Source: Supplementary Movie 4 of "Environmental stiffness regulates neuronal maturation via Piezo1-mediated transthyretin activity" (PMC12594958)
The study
The authors culture primary hippocampal neurons from E17-18 rat embryos on soft (about 0.1 kPa) or stiff (about 10 kPa) polyacrylamide gels and test whether the stiffness of the surroundings, and the mechanosensitive ion channel Piezo1, affect the development of electrical activity.

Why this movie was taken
It is one of four example calcium recordings at day 7 in culture (control or Piezo1 knockdown, soft or stiff gel). This one shows Piezo1 knockdown neurons on a stiff gel. Knockdown was by CRISPR-Cas9 with four guides, giving a mixed population in which not every cell need be edited; which of the two guide sets was used here is not stated. Cells are loaded with the calcium dye Rhod-4 (brighter when calcium rises), used as a readout of spontaneous electrical activity. Single panel, fluorescence microscopy, 63x oil objective, 37 °C. Intensity is colour-coded (dark blue low, green to yellow high). One frame every 80 ms for about 40 s; the video plays at 4x speed. Scale bar 10 µm.

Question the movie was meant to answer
Do Piezo1 knockdown neurons on a stiff gel show spontaneous calcium changes, and if so in which cells and when?

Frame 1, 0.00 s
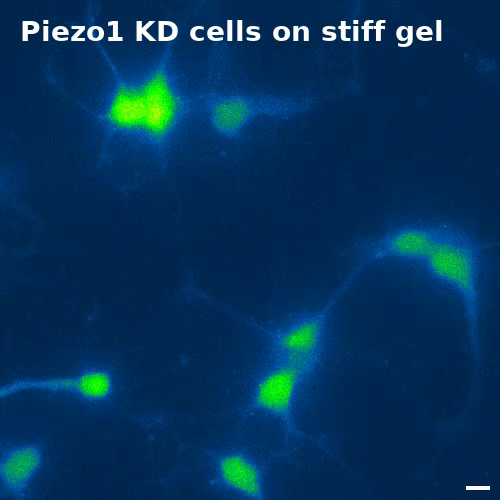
These are young hippocampal neurons, a week in culture, at the stage when they are acquiring the channels and synapses needed to fire. When such a neuron spikes, voltage-gated calcium channels open and calcium floods the soma within milliseconds. Pumps and exchangers then clear it, typically over about a second in thin processes and over several seconds in a thick, dye-loaded soma, so Rhod-4 reports firing as a fast rise and slower decay. Piezo1 passes cations, including calcium, when the membrane is under tension, and could link gel stiffness to electrical maturation. The recording asks whether neurons depleted of Piezo1 on stiff gel fire spontaneously, alone or together, although some cells here may be unedited.

About ten somata hold dye. Two pressed together form the brightest group, with several thin neurites radiating from them and a dimmer neighbour alongside. A central cluster sends a neurite toward a pair of somata, a possible route for synaptic signalling, though contact alone does not prove a synapse. Another cell extends one thick process.

Activity cannot yet be judged. Rhod-4 is not ratiometric, so the brighter somata may simply be thicker, overlapping or better loaded, or may have higher resting calcium; the dim neurites probably reflect their small volume. Only changes against each cell's own baseline will reveal firing.

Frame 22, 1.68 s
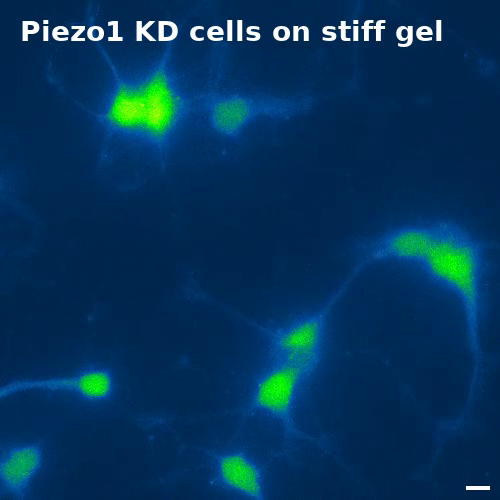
One neuron has now fired: the outer cell of the pair joined by a neurite to the central cluster. Its Rhod-4 signal stays at baseline until 1.44 s, then jumps across the soma by 1.68 s. The long process curving away from it brightens in the same step, out to fine distal branches that were barely visible before. A rise this fast, shared by soma and neurite, fits an action potential or short burst spreading through the cell and opening voltage-gated calcium channels along the way. Slow release from internal stores is less likely, though calcium alone cannot count spikes or show where they began.

The touching partner and central cluster show no comparable rise, so the contacts seen earlier did not visibly recruit them; weaker, subthreshold input would be missed. The brightest pair also stays steady, so its brightness did not mark firing here. At least one cell in this knockdown culture is therefore excitable, but whether that cell was itself edited is unknown.

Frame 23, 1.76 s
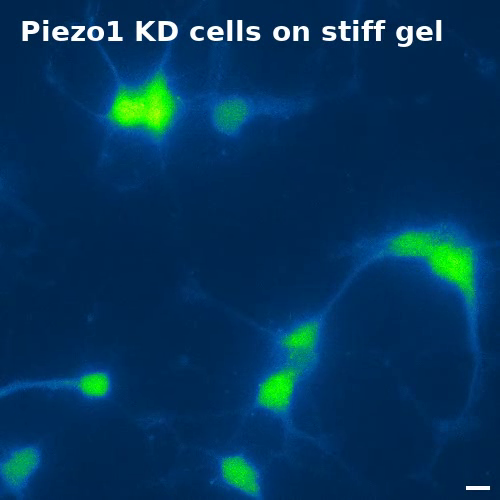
The second neuron of the touching pair now joins in, so the activity is no longer confined to one cell. Its Rhod-4 signal, still close to baseline at 1.68 s, begins to climb across the soma by 1.76 s, together with the neurite reaching toward the central cluster and faint processes on its far side. That extension away from the first neuron argues against mere out-of-focus spillover, although some of these processes could belong to the first cell.

The first neuron is still filling: its soma, the base of its long process and the fine distal branches all brighten further. The distal branches are already closer to their peak than the soma, as expected if calcium fills a thin neurite, with much membrane per volume, sooner than a thick cell body. Additional spikes adding calcium would also prolong the rise.

The short lag, about two frames after the first cell's onset, could reflect synaptic drive, electrical coupling or shared input; sampling at 80 ms cannot separate these. The central cluster shows at most a slight rise, too small to call firing, and the more distant neurons stay steady.

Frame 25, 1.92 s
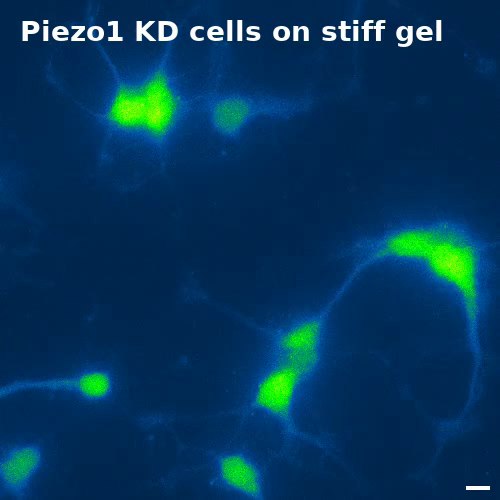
The calcium transient in the touching pair is still building, and activity now extends to the central cluster. In the first neuron, Rhod-4 climbs steadily through 1.92 s in the soma and at the base of its long process, while the thin distal branches reach their peak at about this time. That fits either continued spiking or slower filling of the thick soma, since fine branches, with more membrane per volume, fill and reach their maximum sooner. Its partner also keeps rising, along with the start of the neurite toward the cluster.

In the cluster, the large lower neuron brightens in steps from 1.84 s, and its own neurites stand out more clearly by 1.92 s. A rise shared by soma and neurites suggests that this cell is being driven, perhaps by a few spikes. The dim cell between it and its upper neighbour brightens at least as early, but a neurite from the partner or the lower neuron may cross it. The order, pair first and lower neuron later, is compatible with synaptic spread but does not prove it. The brightest pair and outlying neurons show no rise, so the event remains local.

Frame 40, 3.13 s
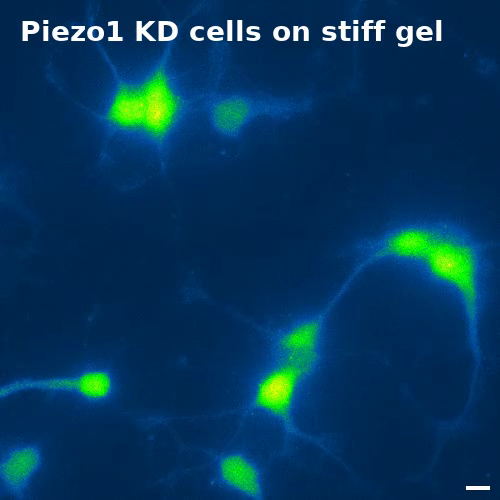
The lower neuron of the central cluster has clearly fired, and two neurons outside the group now fire as well. The lower neuron's Rhod-4 signal climbs from 1.84 s to about 2.5 s, then holds near its peak, with its neurites also visible. Its half-rise comes about 0.27 s after the outer cell's, long for one fast synapse, so several summed inputs or an unseen intermediate cell may lie between. The dim cell beside it brightens too but fades within about a second, as a thin neurite crossing it would, so its own firing is uncertain. The upper neighbour changes little.

The touching pair has levelled off. Signal fades first from the long process and soma margins while the soma centres stay bright, as expected if pumps and exchangers clear thin compartments first.

The single-process neuron, which had been slowly losing signal since the start, rises from 2.81 s in soma and process together. The inner cell of the brightest pair, nearer the dimmer neighbour, follows from 2.97 s with its neurites, while its companion barely changes. Both fire over a second after the outer cell with no visible connection to it, so independent firing or a slow route through unseen cells is likelier than direct relay.

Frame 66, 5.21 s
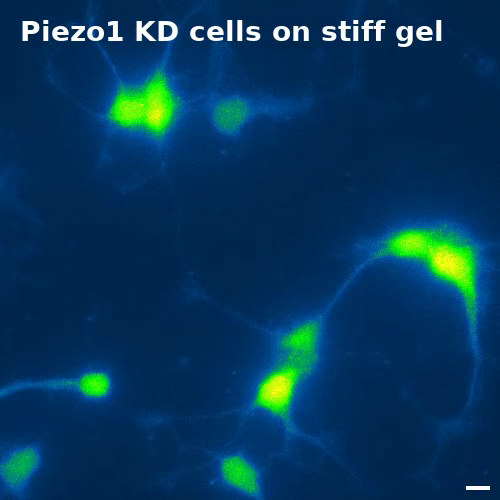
The same three neurons, the touching pair and the lower cluster cell, recover and then fire again, which makes a chance coincidence less likely and a functional connection or shared input more likely. Rhod-4 fades slowly in all three as pumps and exchangers remove calcium, until the outer cell turns upward at about 4.8 s. Its partner follows about 0.1 s later and the lower cluster neuron about 0.2 s later, so the order of the first event is repeated: outer cell, partner, cluster. That fits a leader driving followers, though a shared input reaching each cell with its own delay could do the same. The new calcium adds to what was left from the first event, about 3.2 s earlier, so peak brightness does not give the relative number of spikes.

The dim cluster cell shows a second brief rise, again ambiguous between its own firing and a crossing neurite, while the upper one changes little.

The single-process neuron and the inner cell of the brightest pair finish their rises at about 3.3 s and then decay without a second onset. They stay silent during the trio's event, so their firing follows its own timing.

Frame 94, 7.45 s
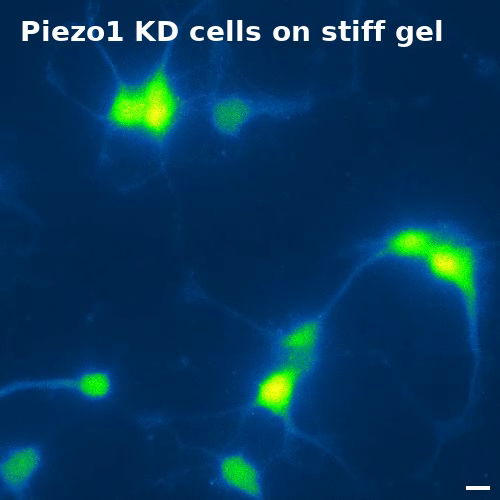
The second event of the trio gives way to recovery, while a neuron outside it fires again. Rhod-4 in the touching pair is highest between 5.3 and 5.8 s, then falls gradually through the outer soma, its partner and the base of the long process. Firing has probably stopped or slowed enough for pumps and exchangers to outpace calcium entry. The somata lose only part of their signal in nearly two seconds; buffering by the dye, saturated extrusion or some continued spiking could each prolong it. The lower cluster neuron peaks slightly later and then declines at a similar relative rate, so all three recover together.

The inner cell of the brightest pair fires a second time, rising from 6.4 s across its soma, about 3.4 s after its first event. The companion pressed against it gains very little, no more than spilled light would give, so touching somata can fire separately. The trio is declining at that moment, which argues against a common trigger.

The single-process neuron keeps recovering, and the dimmer neighbour and the isolated neuron below the cluster show no transient.

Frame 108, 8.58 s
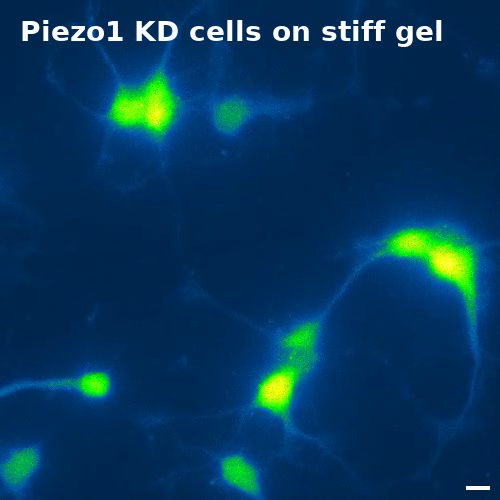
A third event begins in the same three neurons, and shortly before it the single-process neuron fires again. That neuron's Rhod-4 signal rises from about 7.8 s in the soma and along the thick process together, the pattern expected of spiking. It comes about 5 s after its first event and half a second before the trio, whose second event it did not accompany, so a link is doubtful.

The outer cell of the touching pair turns upward at 8.34 s, and the base of its long process brightens with it. The partner rises one to two frames later, along with its neurite toward the cluster, and the lower cluster neuron from about 8.5 s. The sequence is therefore unchanged, with the outer cell leading, though the lag to the cluster has shrunk to about 0.15 s.

Onsets at 1.6, 4.8 and 8.3 s lie 3.2 to 3.5 s apart, suggesting a rhythm, though two intervals cannot establish one. One cell may pace the others, or the small circuit may fire together and then wait for potassium-driven hyperpolarization or synaptic depression to wear off. Calcium has not returned to its starting level between events, so this rise again builds on a residue. The brightest pair shows no new onset here.

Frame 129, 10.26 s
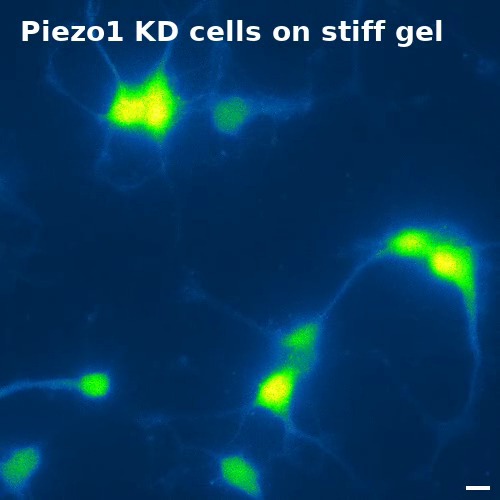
Both cells of the brightest pair now fire, one after the other. The inner cell, nearer the dimmer neighbour, goes first: its Rhod-4 signal steps up at 9.78 s, its third event, again about 3.4 s after the last. The outer soma stays near baseline until 10.10 s and then jumps at 10.18 s, roughly 0.4 s later, in its first clear transient. Neurites radiating from both stand out more, and calcium rising in soma and neurite together fits spiking that opens voltage-gated channels along the cell. The inner soma gains a little again as its companion fires, which may be spilled light or another spike.

The companion ignored the inner cell's two earlier events, so the contact between them does not reliably transmit. Summed input may have brought it to threshold this time, or it may have been triggered separately. The dimmer neighbour does not follow.

The touching pair and the lower cluster neuron are meanwhile recovering from their third event. The brightest pair therefore rises more than a second after that event began, too late for simple fast synaptic relay. An independent trigger, or slower input through unseen cells, is more likely.

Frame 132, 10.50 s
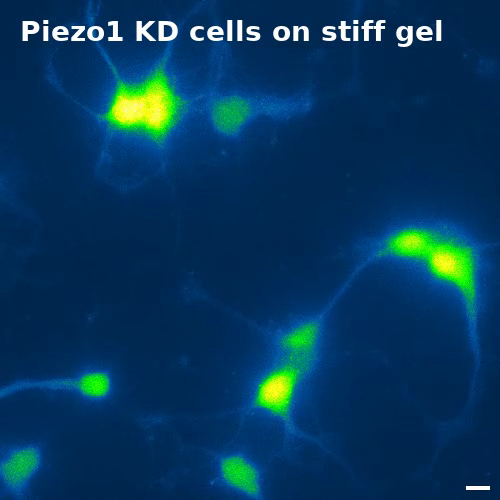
Calcium is still climbing in one cell of the brightest pair, the soma farther from the dimmer neighbour. Its Rhod-4 signal steps up by 10.34 s, continues to about 10.42 s and then roughly levels by 10.50 s, with the neurite leaving its far side also standing out more. A rise spread over several frames suggests repeated spikes adding calcium faster than it is cleared, although slow filling of a thick soma could contribute.

The partner nearer the dimmer neighbour, which fired first, gains little over the same frames and is already close to its own peak. The new calcium is therefore mainly in the far cell, and this is by far the larger of the pair's two rises. The small extra gain in the inner cell may be spilled light or one more spike.

The dimmer neighbour has barely moved, so proximity has not yet recruited it. The touching pair and the lower cluster neuron hold or fade slightly, with no fresh rise, consistent with this burst running on its own timing.

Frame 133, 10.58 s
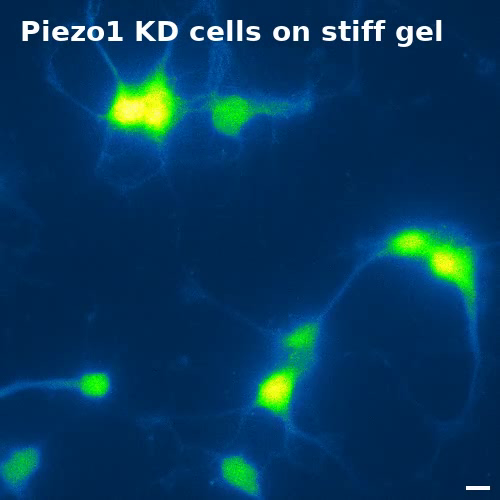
The dimmer neighbour beside the brightest pair has now fired. Its Rhod-4 signal, flat through 10.50 s, jumps within one 80 ms frame across the soma and along its thick process, and thin neurites above the soma and beyond the process tip emerge too. A step this fast across the whole cell fits an action potential or short burst opening voltage-gated calcium channels throughout, as in the first neuron at 1.68 s. The last note's reading that this cell was not recruited held only until 10.50 s.

The pair's somata barely change, so spilled light cannot explain the jump, though fine neurites around and below them sharpen. These may belong to the neighbour, or report a new spike in the pair that its already calcium-loaded somata hide. The neighbour fires after the pair's burst began, compatible with summed synaptic input, but coincidence remains possible. The touching pair and lower cluster neuron show no matching rise, so this activity appears local.

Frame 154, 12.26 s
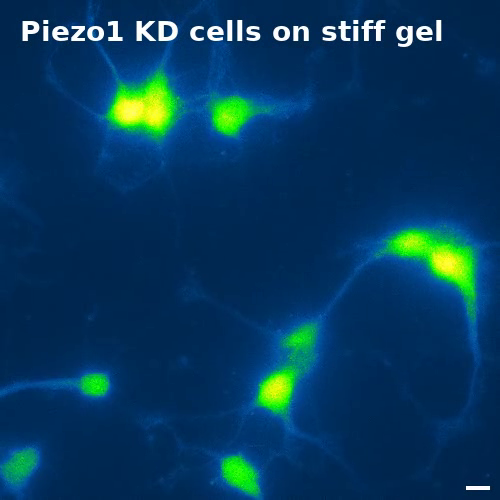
The dimmer neighbour's calcium now spreads through its compartments at different rates. Its soma keeps filling until about 10.9 s and stays high, while its thick process peaks around then and fades by 12.26 s. This repeats the pattern in the first neuron: thinner compartments, with more membrane per volume, clear calcium sooner. The brightest pair loses signal from its fine neurites but little from its somata, so its burst has probably ended or slowed.

Another neuron, the isolated one below the central cluster, joins in between 11.38 and 11.70 s. Its whole soma brightens and stays raised, and neurites near it stand out more, which suggests spiking, though their ownership is uncertain.

The touching pair appears to begin a fourth event by 12.26 s, clearest in the outer soma, its process and the distal branches. That is roughly 3.6 s after the third, strengthening the case for a rhythm. The lower cluster neuron, still loaded with calcium, shows no clear new rise yet.

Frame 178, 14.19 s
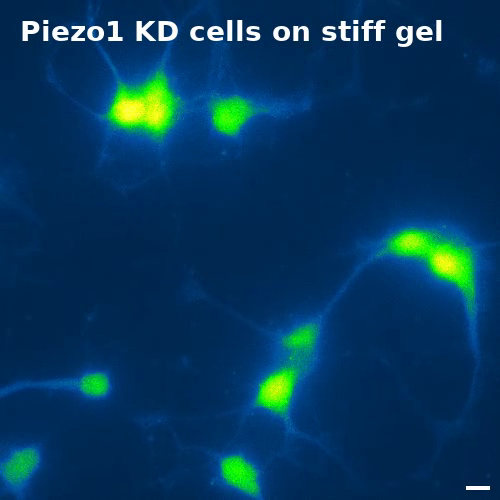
The fourth event in the touching pair ends soon after its onset, and every active cell then recovers. Rhod-4 in both somata stays near its peak until about 12.6 s, then falls gradually through 14.19 s. The base of the outer cell's long process and its fine distal branches dim faster, so calcium extrusion again outpaces entry. The lower cluster neuron shows no resolvable rise and keeps fading through the event. It joined the first three but not this one, although the partner, whose neurite reaches toward the cluster, did fire. Transmission may have failed, for example through synaptic depression, or its own hyperpolarization may have held it below threshold.

The dimmer neighbour and its thick process keep losing signal, and the isolated neuron stays raised with only a slight decline. In the brightest pair the inner soma falls clearly and the outer one more gently, while nearby fine neurites fade, consistent with slow clearance from thick compartments. The single-process neuron continues its decline from its second event. With no new onset visible after the pair's, the interval fits a shared quiet phase, although the cells entered it from separately timed events.

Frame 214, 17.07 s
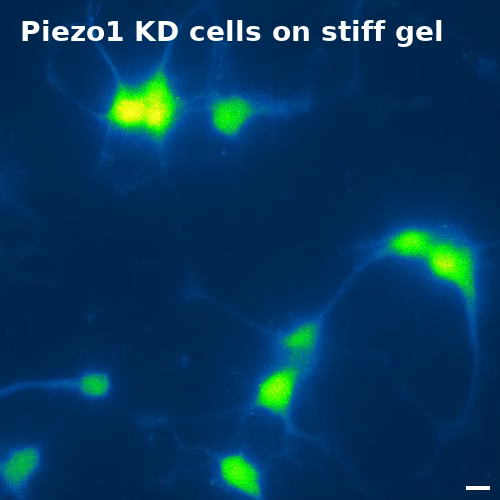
The touching pair skips the event its earlier timing predicted, while two other neurons fire. The pair's onsets came about every 3.5 s, so a fifth was due near 15.5 s. Instead, Rhod-4 keeps declining in both somata and along the outer cell's long process through 17.07 s, about 5 s after the fourth onset. Repeated firing may have left a longer-lasting potassium-driven hyperpolarization or depleted synaptic vesicles, or the drive may simply be irregular. In hippocampal CA1 neurons, calcium-dependent slow afterhyperpolarization typically lasts 1 to 5 s (PMC8730529), enough to space events like these. The lower cluster neuron fades over the same period.

The inner cell of the brightest pair fires a fourth time from about 14.3 s, rising across its soma while its companion only declines. The isolated neuron follows at 15.1 s with a second step, reached over about half a second and held above its first plateau. Each builds on calcium left from its earlier firing, so a raised soma here means recurrent activity rather than a single unresolved rise. The two are 0.7 s apart and far from each other, so separate timing is likely. The dimmer neighbour and its thick process continue to recover.

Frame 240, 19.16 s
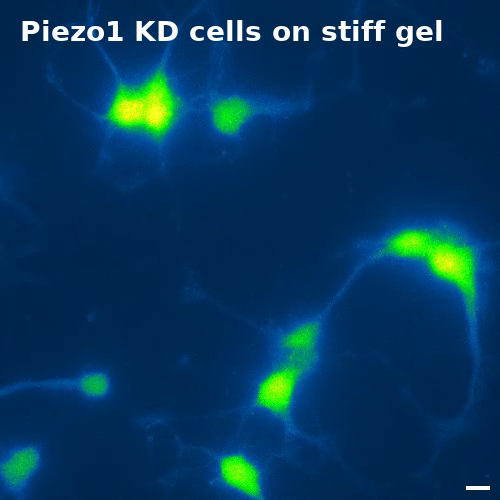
The touching pair ends its long silence with a fifth event, and the isolated neuron fires almost with it. Rhod-4 drifts down in both paired somata until about 18.8 s. By 19.16 s it has risen sharply in the outer soma and along its long process to the fine distal branches, and more modestly in the partner and its neurite toward the central cluster. This whole-cell rise again fits spiking that opens voltage-gated calcium channels along soma and process. The lower cluster neuron joins from 18.92 s, with its half-rise about 0.15 s behind the outer cell, so the trio is still functionally linked or shares input after the fourth event passed it by.

The isolated neuron below the cluster steps up from 19.0 s, its third event. Its place just after the lower cluster neuron would fit a synaptic follower, but its two earlier events did not coincide with the trio's, so chance is as likely.

The trio's onset comes about 7 s after the fourth, close to twice the earlier interval, so a missed cycle or irregular firing with longer recovery fit equally well. The inner cell of the brightest pair had already fired a fifth time at 17.7 s, alone, and is recovering. The dimmer neighbour keeps recovering too.

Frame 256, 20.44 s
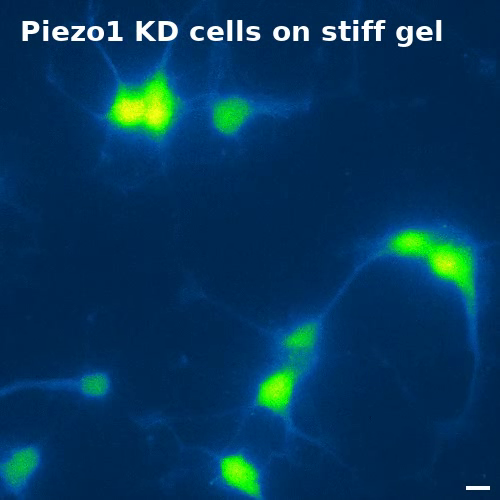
The fifth event is short: calcium entry ends soon after its onset, and the trio is already recovering. In the outer cell of the touching pair, Rhod-4 peaks at about 19.2 s, then falls slowly across the soma and the base of its long process. The fine distal branches fade from the start and are much weaker by 20.44 s, as in the earlier events, fitting faster clearance in thin compartments. The partner and its neurite toward the cluster dim more modestly. The lower cluster neuron peaks near 19.4 s and slips only slightly. With no renewed rise, a single spike or brief burst is the likeliest cause.

The isolated neuron completes the rise that began with the trio, levelling at about 19.3 s, higher than after either of its earlier events, and then starts a slow decline. The stepwise build-up shows that its events come faster than its soma can clear the calcium.

The brightest pair only loses signal, the inner cell from its latest event and the outer cell from its single large one at 10.2 s. Neither answers the trio, so this group still runs on its own timing.

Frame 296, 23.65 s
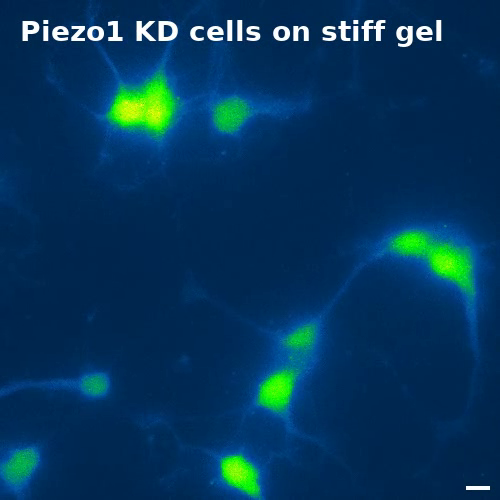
The recurrent trio stays in recovery, with no sixth event by 23.65 s, but the isolated neuron fires again. Rhod-4 falls smoothly in both somata of the touching pair and along the outer cell's long process, and the lower cluster neuron fades more gently. Calcium extrusion is therefore still outpacing entry more than 4 s after the fifth onset. Another event at the early 3.5 s spacing was due near 22.3 s, so the trio has slowed since its first four events, through accumulated hyperpolarization or synaptic depression, or its drive is simply irregular.

The isolated neuron steps up from 22.4 s to its highest level so far and then begins to decline. This is its fourth event, with intervals of 3.7, 3.9 and 3.4 s, more regular than the trio has been. It fires here while the trio is silent, so it does not need them, and its near-coincidence with their fifth event was probably chance. A steady interval in a cell that fires alone suits an intrinsic pacing mechanism, such as a calcium-activated potassium current that must decay before the next spike, but unseen inputs are not excluded.

The brightest pair and the dimmer neighbour only dim.

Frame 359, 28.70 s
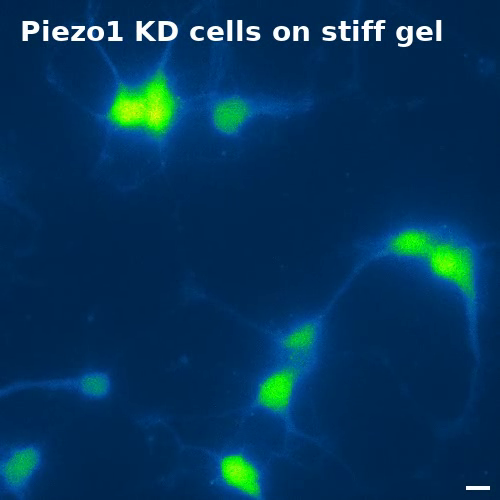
The touching pair fires a sixth time from about 25.1 s, ending its quiet phase. Rhod-4 rises in both somata, the base of the outer cell's long process, its distal stretch and the partner's neurite toward the central cluster, again the whole-cell pattern expected of spiking. Both cells then recover slowly through 28.70 s, the distal process losing its signal earlier than the somata.

This onset comes about 6.2 s after the fifth, not a clean multiple of the early 3.5 s spacing, which favours irregular firing with longer recovery over a fixed rhythm with missed cycles. The lower cluster neuron does not respond, as in the fourth event. The dim cell beside it brightens faintly, along the edge facing the pair. Because this happens without the lower neuron, it probably reports a neurite from the partner crossing the cluster, in which case the spike reaches the cluster but fails to drive the lower cell.

Two other neurons fire separately. The isolated neuron steps up at about 27.3 s, its fifth event, and the inner cell of the brightest pair at about 27.8 s, after some 10 s of silence. Its companion again stays flat, and the pair of events falls within the trio's recovery.

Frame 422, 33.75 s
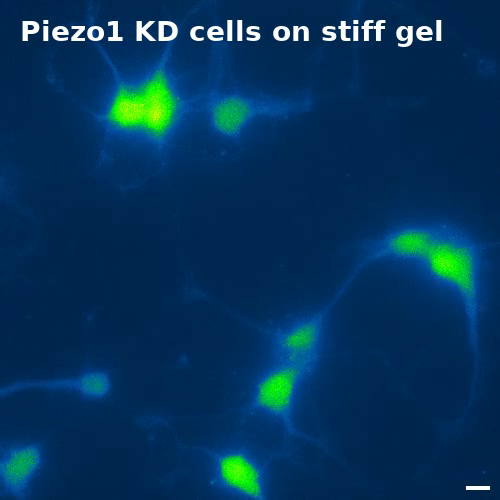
The outer cell of the touching pair fires a seventh time, now without its followers. Its Rhod-4 signal keeps declining until about 29.3 s, then steps up by 29.50 s across its soma, the base of its long process and the fine distal branches, before a slow decline to 33.75 s. The rise is about half that of the sixth event, compatible with fewer spikes. The partner gains no more than light spilled from its neighbour would give, and the lower cluster neuron only fades. Coupling within the trio is therefore less reliable than in the first three events, perhaps because a weaker burst releases less transmitter or because synapses are depressed, though residual calcium may hide very small responses. The onset comes about 4.2 s after the sixth, so intervals are irregular rather than progressively longer.

The other two recurrent neurons also fire. The isolated neuron steps up from 32.1 s, its sixth event, about 5 s after the last, and the inner cell of the brightest pair from 33.2 s, more weakly than before. None of these onsets coincides with the outer cell's, so at least three neurons are firing repeatedly on separate schedules.

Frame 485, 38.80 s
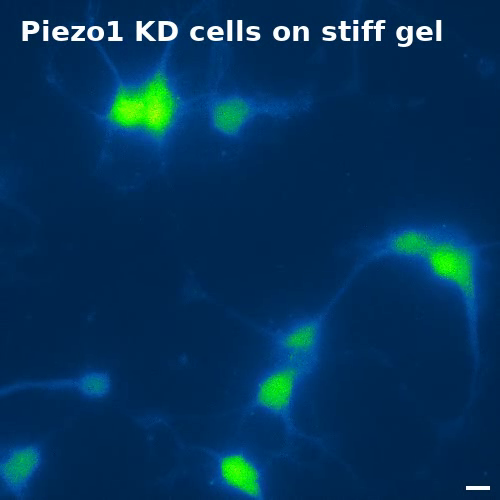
The outer cell of the touching pair fires an eighth time, and two other neurons each fire once more before the recording ends. In the outer cell, Rhod-4 fades until 35.4 s, then rises within about 0.25 s in the soma, along the long process and in the fine distal branches, and declines through 38.80 s. The rise is small but spans the whole cell, as a single spike or very short burst would. The partner shows no more than spilled light and the lower cluster neuron does not respond, so the leading cell again fires alone.

The inner cell of the brightest pair steps up weakly at about 36.8 s, its eighth event, and the isolated neuron from 37.1 s, its seventh. Their onsets lie more than a second after the outer cell's and 0.3 s from each other, too inconsistent with earlier timing to show a link.

Across the recording, calcium transients recur in the outer cell, at first with its partner and the lower cluster neuron, and independently in the isolated neuron and the inner brightest cell. Neurons in this knockdown culture can therefore be repeatedly active, but this movie alone, without per-cell editing status, cannot show the effect of Piezo1 loss.

